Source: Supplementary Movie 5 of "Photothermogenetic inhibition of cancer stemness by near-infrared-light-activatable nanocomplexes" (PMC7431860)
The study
The authors coat carbon nanohorns, which turn near-infrared light into heat, with PEG and an antibody against TRPV2, a heat-sensitive ion channel (particles called TRPV2–PCNH). They combine these particles with a 1064-nm laser on cancer cells made to overexpress TRPV2, and test the effects on the cells and on tumours.

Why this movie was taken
It repeats the live calcium test in a second cell type. The cells are cultured C6 rat glioma cells transfected with mCherry-tagged TRPV2 and pretreated with TRPV2–PCNH (methods: 100 µg/ml for 24 h). Green is the calcium dye Fluo-8 (brighter when calcium inside the cell rises); the mCherry tag does not appear to be shown. Single panel, fluorescence microscope with the laser built in and an EM-CCD camera. The spot irradiated, the laser power and duration for this movie, the frame interval and the scale are not given; no clock, label or scale bar is visible in the first and last frames.

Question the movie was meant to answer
Does calcium dye fluorescence change in these cells with laser irradiation and, if so, where and when?

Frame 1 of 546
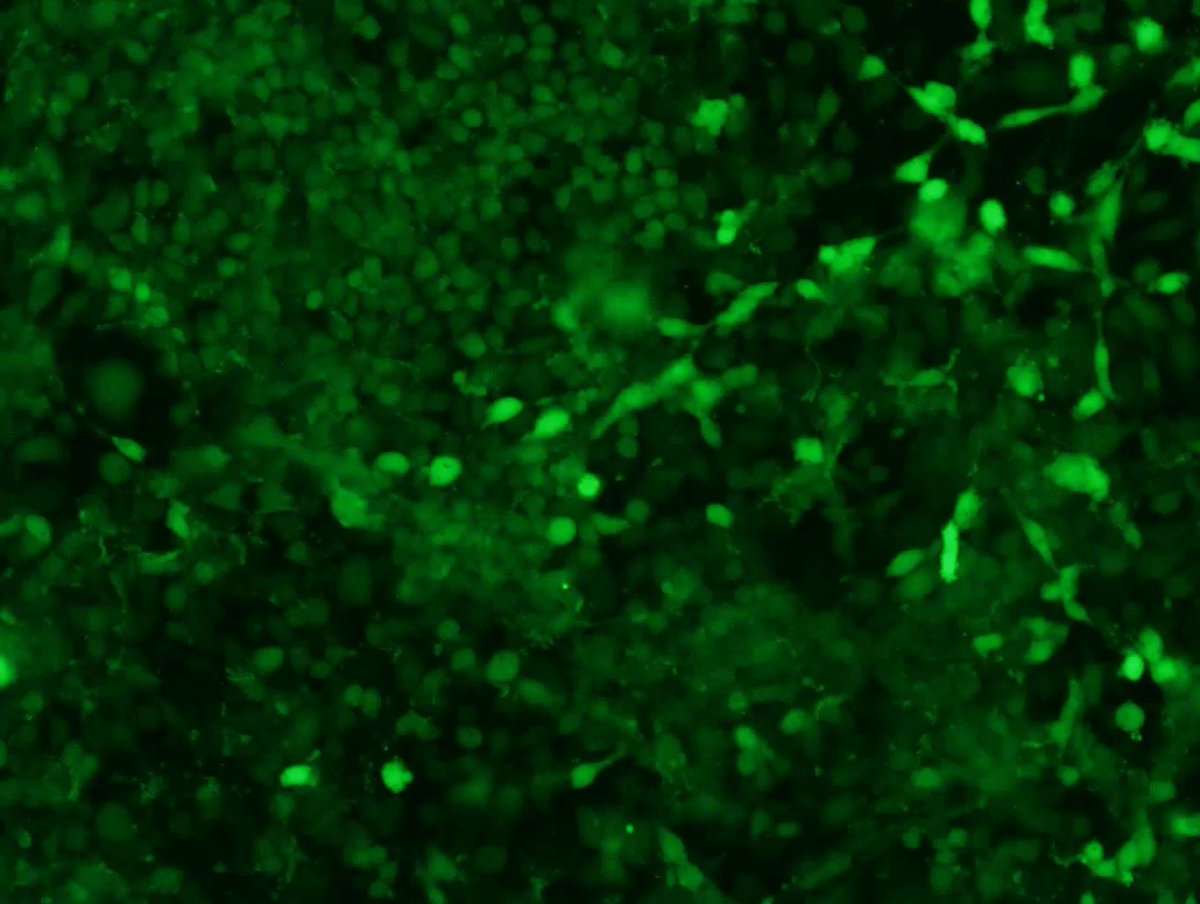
These C6 glioma cells keep resting cytosolic calcium near 100 nM, roughly ten-thousandfold below that of the medium, by pumping it out across the plasma membrane and into the endoplasmic reticulum. Opening a calcium-permeable channel therefore lets calcium rush in down a steep gradient. TRPV2 is such a channel; in other work, rodent TRPV2 needs heat above about 50 °C to open. The nanohorns, targeted to it by antibody, should turn near-infrared light into heat close to the channel, and the experiment asks whether Fluo-8 then reports a calcium rise, and whether that rise stays local or spreads.

The culture now looks like a mixed starting population, though one frame cannot show whether the laser is already on. Most cells in the crowded layer hold dim, fairly even Fluo-8 signal, consistent with low calcium. Scattered spindle-shaped cells with thin processes, typical of C6, shine much brighter where the culture is sparser, as do some compact round cells. Because Fluo-8 is a single-wavelength dye, these differences may reflect dye loading or cell thickness as much as calcium; some round cells may be dividing or stressed. TRPV2 expression probably also varies between transfected cells, but its tag is not visible here. Each cell's change from its own baseline will be the useful measure.

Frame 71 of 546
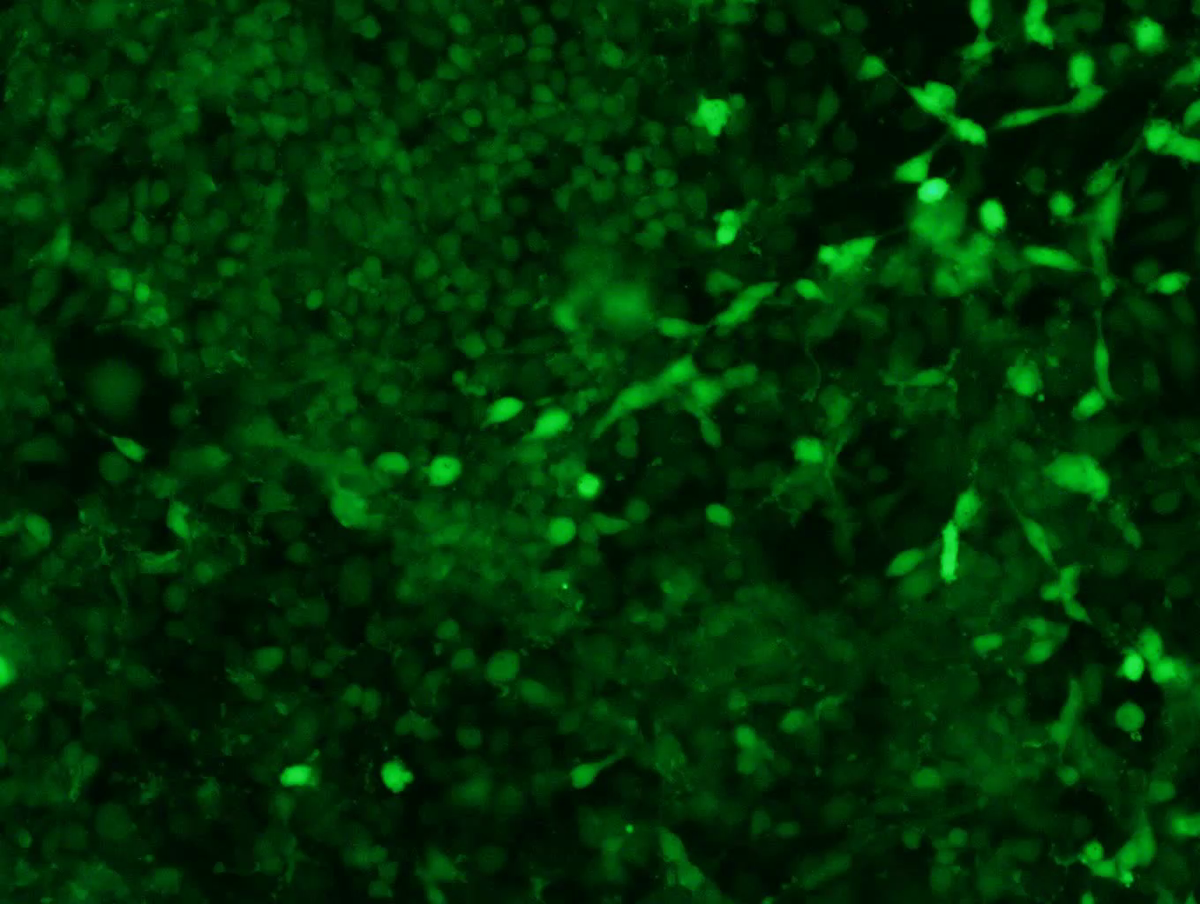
Two bright, well-separated cells are gaining cytosolic calcium on their own while most of the culture stays at baseline. One is a compact, rounded cell in the sparse region; the other is a branched cell at the edge of the dense layer. Both already had high Fluo-8 signal. It climbs by about 15% and 25% and flattens after roughly frame 50–60 without falling back, so calcium entry or release is probably being held slightly ahead of the pumps. That slow step is unlike a brief, store-driven spike. Their neighbours do not follow, so no calcium wave is spreading, and a general change in illumination cannot explain the rise.

Cells with many TRPV2 channels and bound nanohorns could behave this way if a laser were already heating them, but two responders so far apart make one local heat source unlikely. Stressed cells losing calcium control, leaky membranes or spontaneous signalling fit as well. The dense layer's dim signal drifts down by only a few per cent, probably from bleaching, and shows no widespread TRPV2 response so far, making this interval a useful baseline for most cells.

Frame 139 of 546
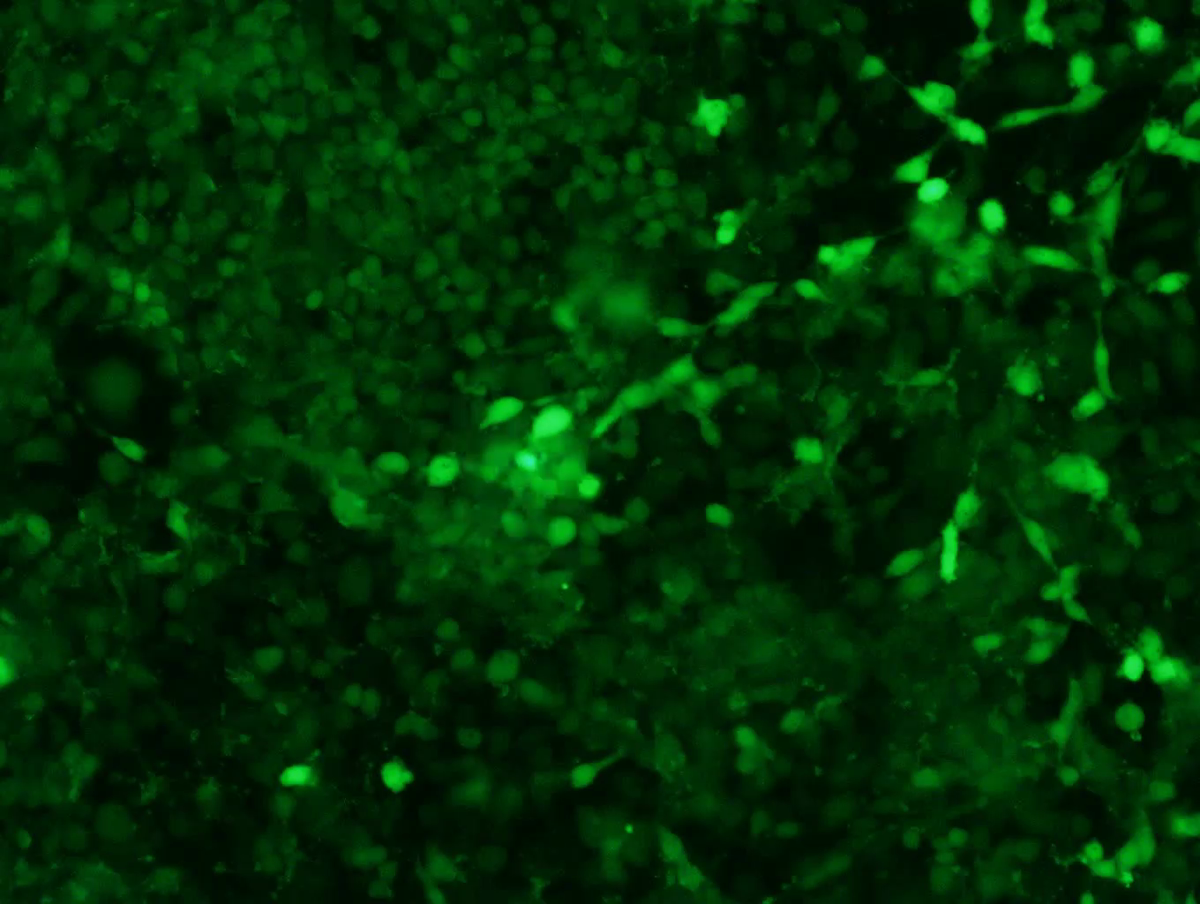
A tight group of neighbouring cells has begun raising cytosolic calcium, probably because the laser is now heating them. From about frame 112 the dye dims around this group, then across the field, by up to about 6% nearby and 3% far away. Warming usually dims such dyes, and cells in the study's control movies, even without particles or added TRPV2, dim similarly during what are probably their irradiations. The dimming therefore suggests the laser came on near frame 110, aimed at this focus.

Two dim cells between the bright oval cells respond almost at once: both are bright by 112, then partly lose signal by 116–120. One then becomes a compact, irregular, very bright body beside dark specks (118–127), which looks like local injury: a ruptured or blebbing cell, a vapour bubble or an overheated nanohorn clump. Calcium then rises in neighbours, reaching one oval cell and the near tip of an elongated cell by 139. Since heat alone dims the dye, these gains should be real calcium.

Heat-opened TRPV2, torn membranes, or ATP from the injured cell could each drive this spread, and the movie cannot separate them. The earlier isolated responders lie far from the focus and rose before the dimming, so laser heating is an unlikely cause there.

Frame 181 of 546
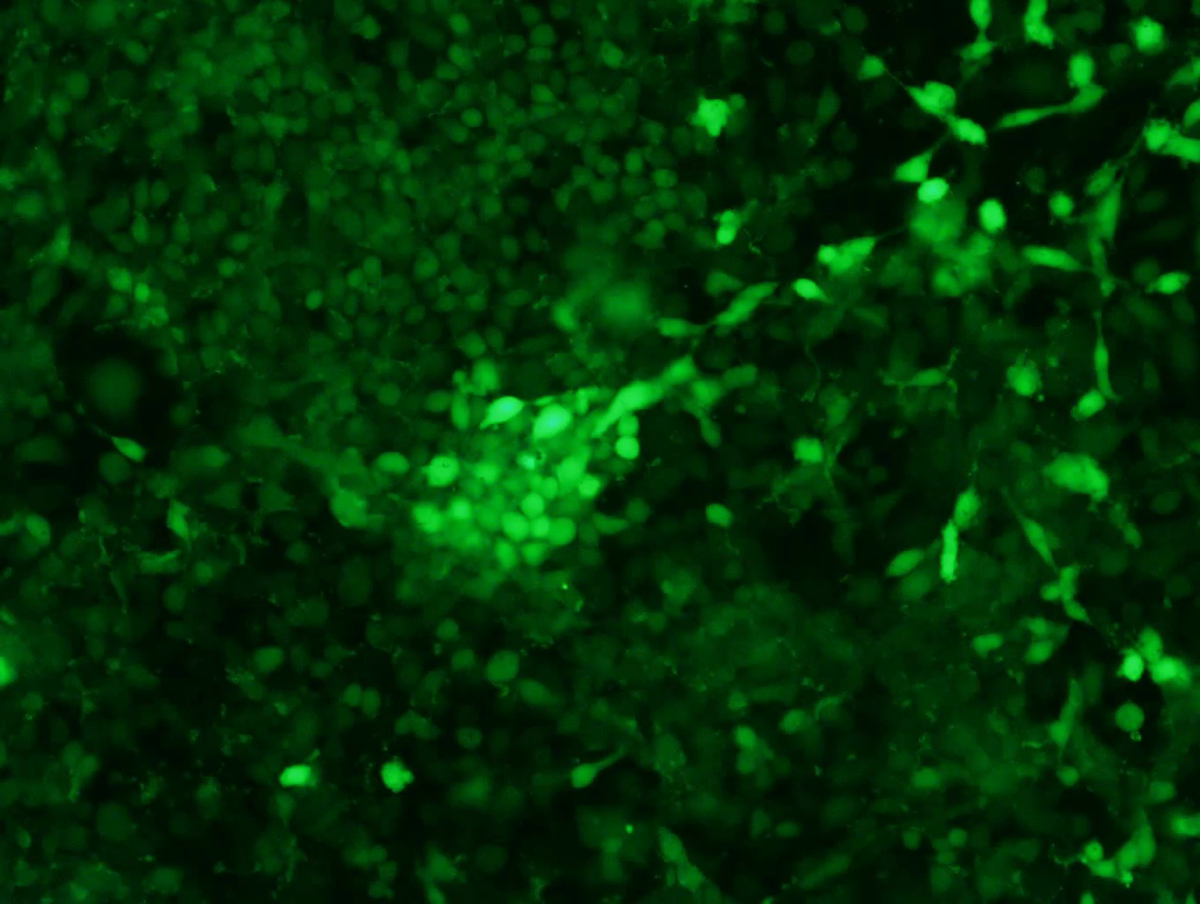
The calcium response keeps recruiting neighbours outward although the heating has probably stopped. The dimming around the focus starts to lift at about frame 139 and is gone by about 154, as expected if the laser went off near 139 and the dish cooled. Recovery from dimming adds only a few per cent away from the focus, so it cannot explain the large rises in newly bright cells. Cells below and beside the focus switch on first, fastest between about 139 and 152. Cells beyond the oval pair and along the lower-left rim follow more slowly. The elongated cell, earlier raised only at its near tip, brightens along more of its body, as if calcium were entering or being released progressively from that end.

Recruitment during cooling argues against a widening heated zone. A chemical signal from injured cells, such as ATP, or slow calcium loading of cells already heated fits better. Sustained elevation does not exclude ATP: in C6 cells it evokes a store-release spike followed by sustained entry through store-operated channels (PMC2807438). One spindle cell farther along the chain brightens while cells between barely change, so distance alone does not set sensitivity.

At the centre, the compact bright body dims beside its dark gap, possibly losing dye through a damaged membrane.

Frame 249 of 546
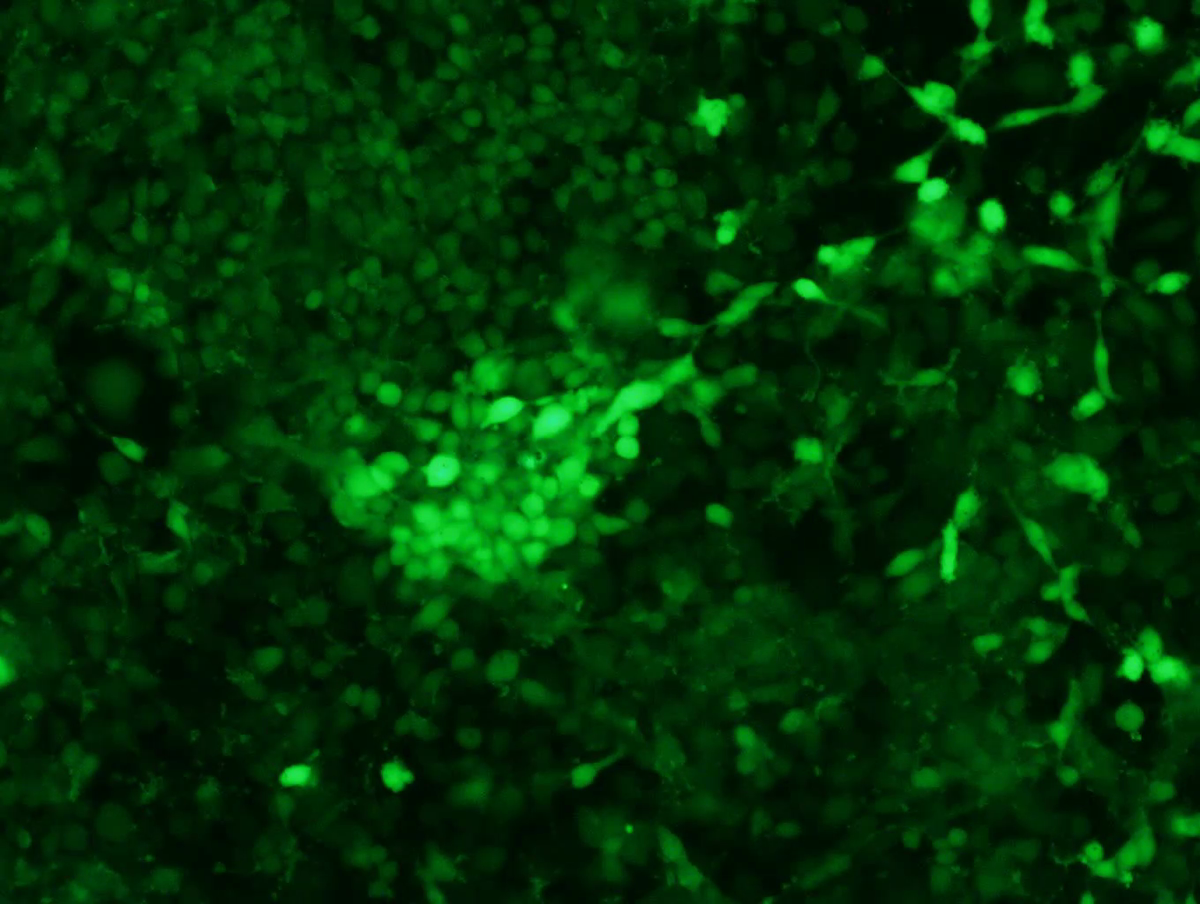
The calcium rise is still recruiting cells, now mainly at its left and lower-left edge. The lower-left rim fills in first. A cluster farther left then climbs, mostly after frame 215, and small cells along the upper rim and round cells above and to the left switch on last. Cells recruited earlier largely stay high, so their pumps are still not restoring baseline, although the compact body at the centre keeps fading. The distant layer remains dim.

The spread is uneven: cells just right of the focus barely extend the front, although fewer cells there could explain this. Because the laser has probably been off since about frame 139 and no heat-related dimming remains, slow warming is now an unlikely driver. A diffusing signal such as ATP, passed on or topped up by newly responding cells, would explain recruitment that continues without heat. Channels or membranes altered by the earlier heating could also load nearby cells slowly, but they explain poorly why ever more distant cells respond later. Channel number, particle load or receptor number could set each cell's delay. The dark gap at the centre persists without clearly enlarging, so the suspected damage has not visibly spread with the calcium.

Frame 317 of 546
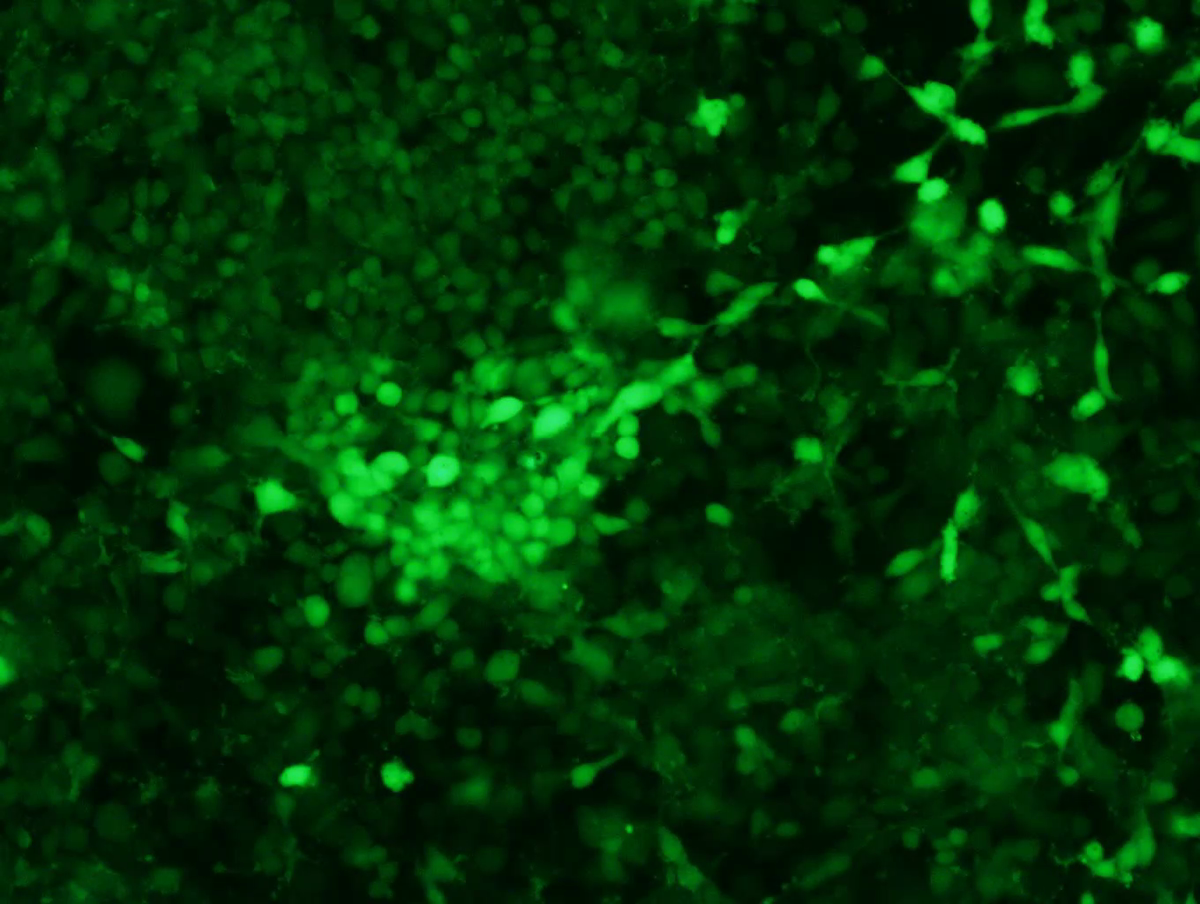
Single cells beyond the rim are now switching on at separate times, as expected if each has its own threshold for the spreading stimulus. An angular cell left of the cluster stays near baseline through frame 272, rises by 283, is bright by 294 and then holds. A round cell below-left begins earlier, near 265, and a large oval neighbour follows between about 298 and 311. The upper-left rim fills in gradually. To the right, above and below the focus only scattered cells respond, while the distant layer stays dim.

The front skips dim cells, which argues against a strict cell-to-cell relay; C6 cells express very little connexin43 (PMC6433981), so gap-junction coupling should be weak. Diffusing ATP could reach past unresponsive cells, with receptor or TRPV2 level probably deciding who responds. Late responders staying high is compatible with continuing entry, whether through TRPV2, store-operated channels or a leak.

The first responders around the focus have meanwhile lost about 15% of their peak rise, so their calcium may be starting to come down or their dye to leak. Most recruited cells keep shape and dye, so gross membrane rupture is unlikely there.

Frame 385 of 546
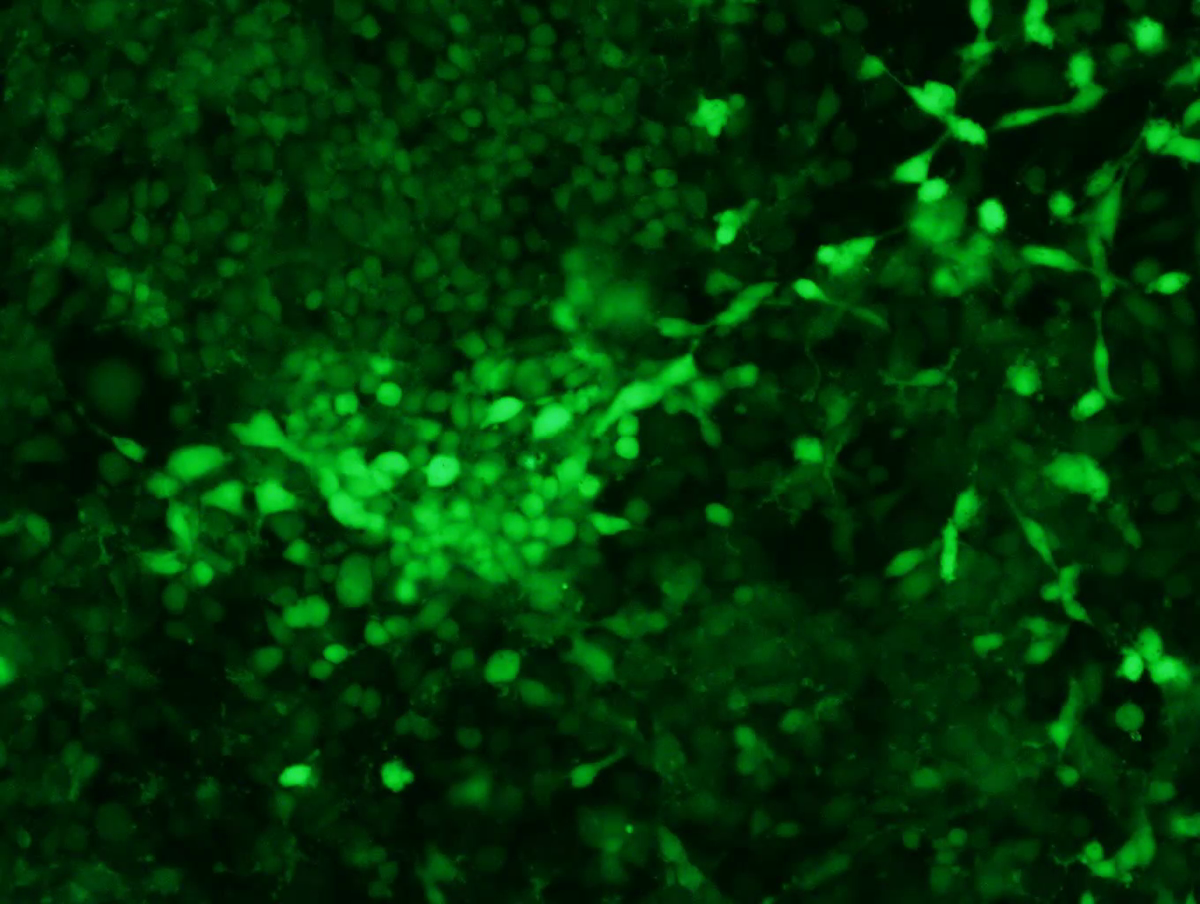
The calcium response has recruited a group of larger, spread cells on the left flank in a short burst, then slowed. An oval cell beyond the lone angular responder begins rising by frame 328 and is bright by 351. The triangular cell beside the angular one stays dim until about 340, then switches on by 351, while a pair and a small cell below the cluster rise over the same period. An elongated cell at the upper-left rim fills more slowly, its body still gaining signal after 351.

The angular cell therefore responded early rather than alone, and some neighbours that looked insensitive were only delayed. That fits a shared diffusing stimulus, such as ATP, crossing different cell thresholds, perhaps renewed by release from responding cells. The left edge has advanced at a fairly steady pace since about frame 215, whereas simple diffusion from one source should slow with distance, so renewal or medium flow toward that side may help.

The leftward bias may also reflect higher TRPV2, receptor or particle load there. New recruits hold their calcium high, but the first responders at the focus have now lost about a quarter of their peak rise, so clearance, channel inactivation or dye loss is gaining there. The distant dense layer remains at baseline.

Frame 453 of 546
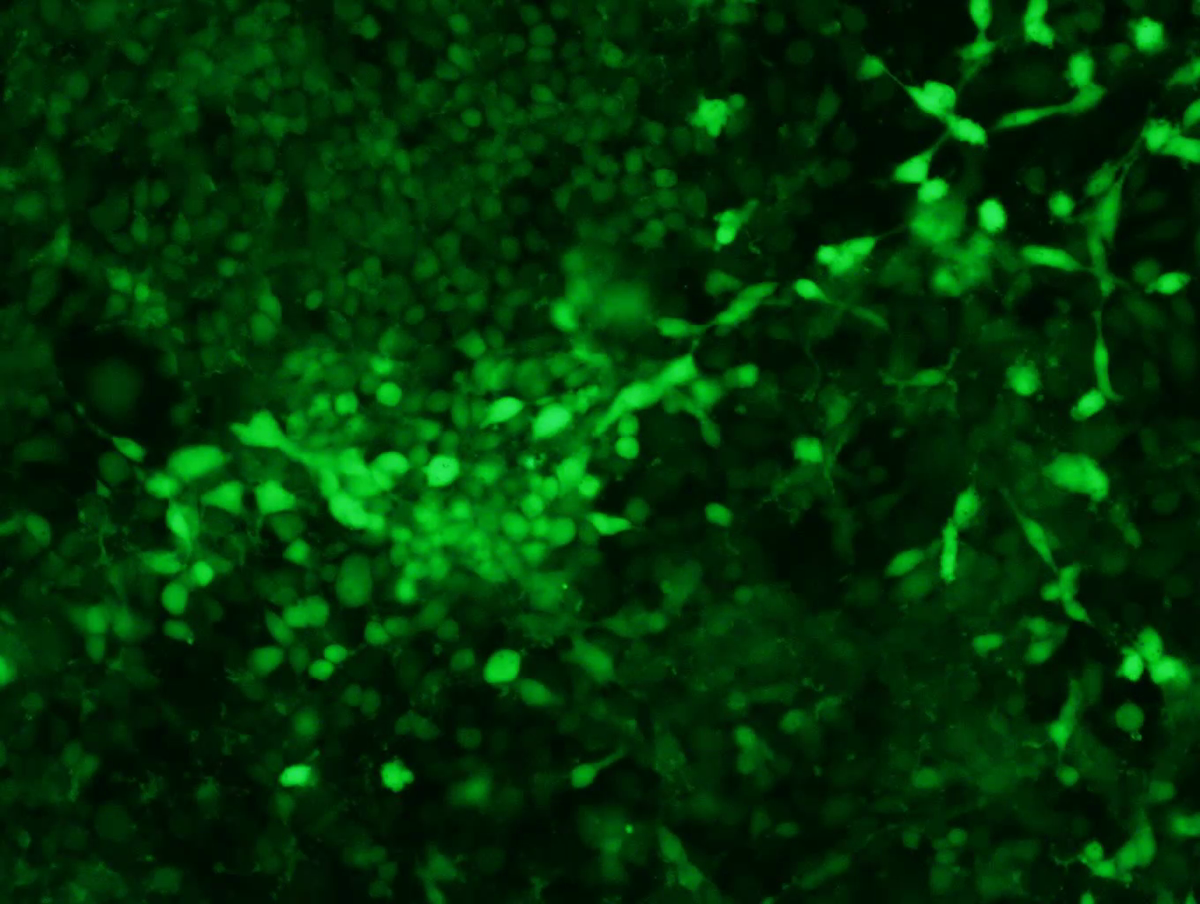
Calcium recruitment continues at the lower-left edge, where another set of cells crosses its response threshold. An oval cell below the left-flank group and a smaller one beneath it brighten steadily from about frame 395 to 430, then rise only slightly. Dimmer cells farther left rise too, and a round cell and a small pair along the lower rim, already partly raised, gain further signal. A dim cell lower still begins to rise by about 415, and a cell at the upper-left margin also climbs.

This loose timing among separated cells fits diffusing ATP or a similar signal better than a strict contact relay, while the distant culture's low signal shows the response is still regional.

Behind the front the response is fading: the first responders around the focus have lost about a third of their peak rise while keeping their outlines, and the next ring has begun to follow. Most distant bright cells have not faded, so bleaching alone is a poor explanation; partial calcium clearance, channel inactivation or slow dye leakage fits better. Small dark spots in one bright compact cell left of the focus were already there in the first frame, so they are probably vacuoles or absorbed nanohorn clumps rather than heat injury.

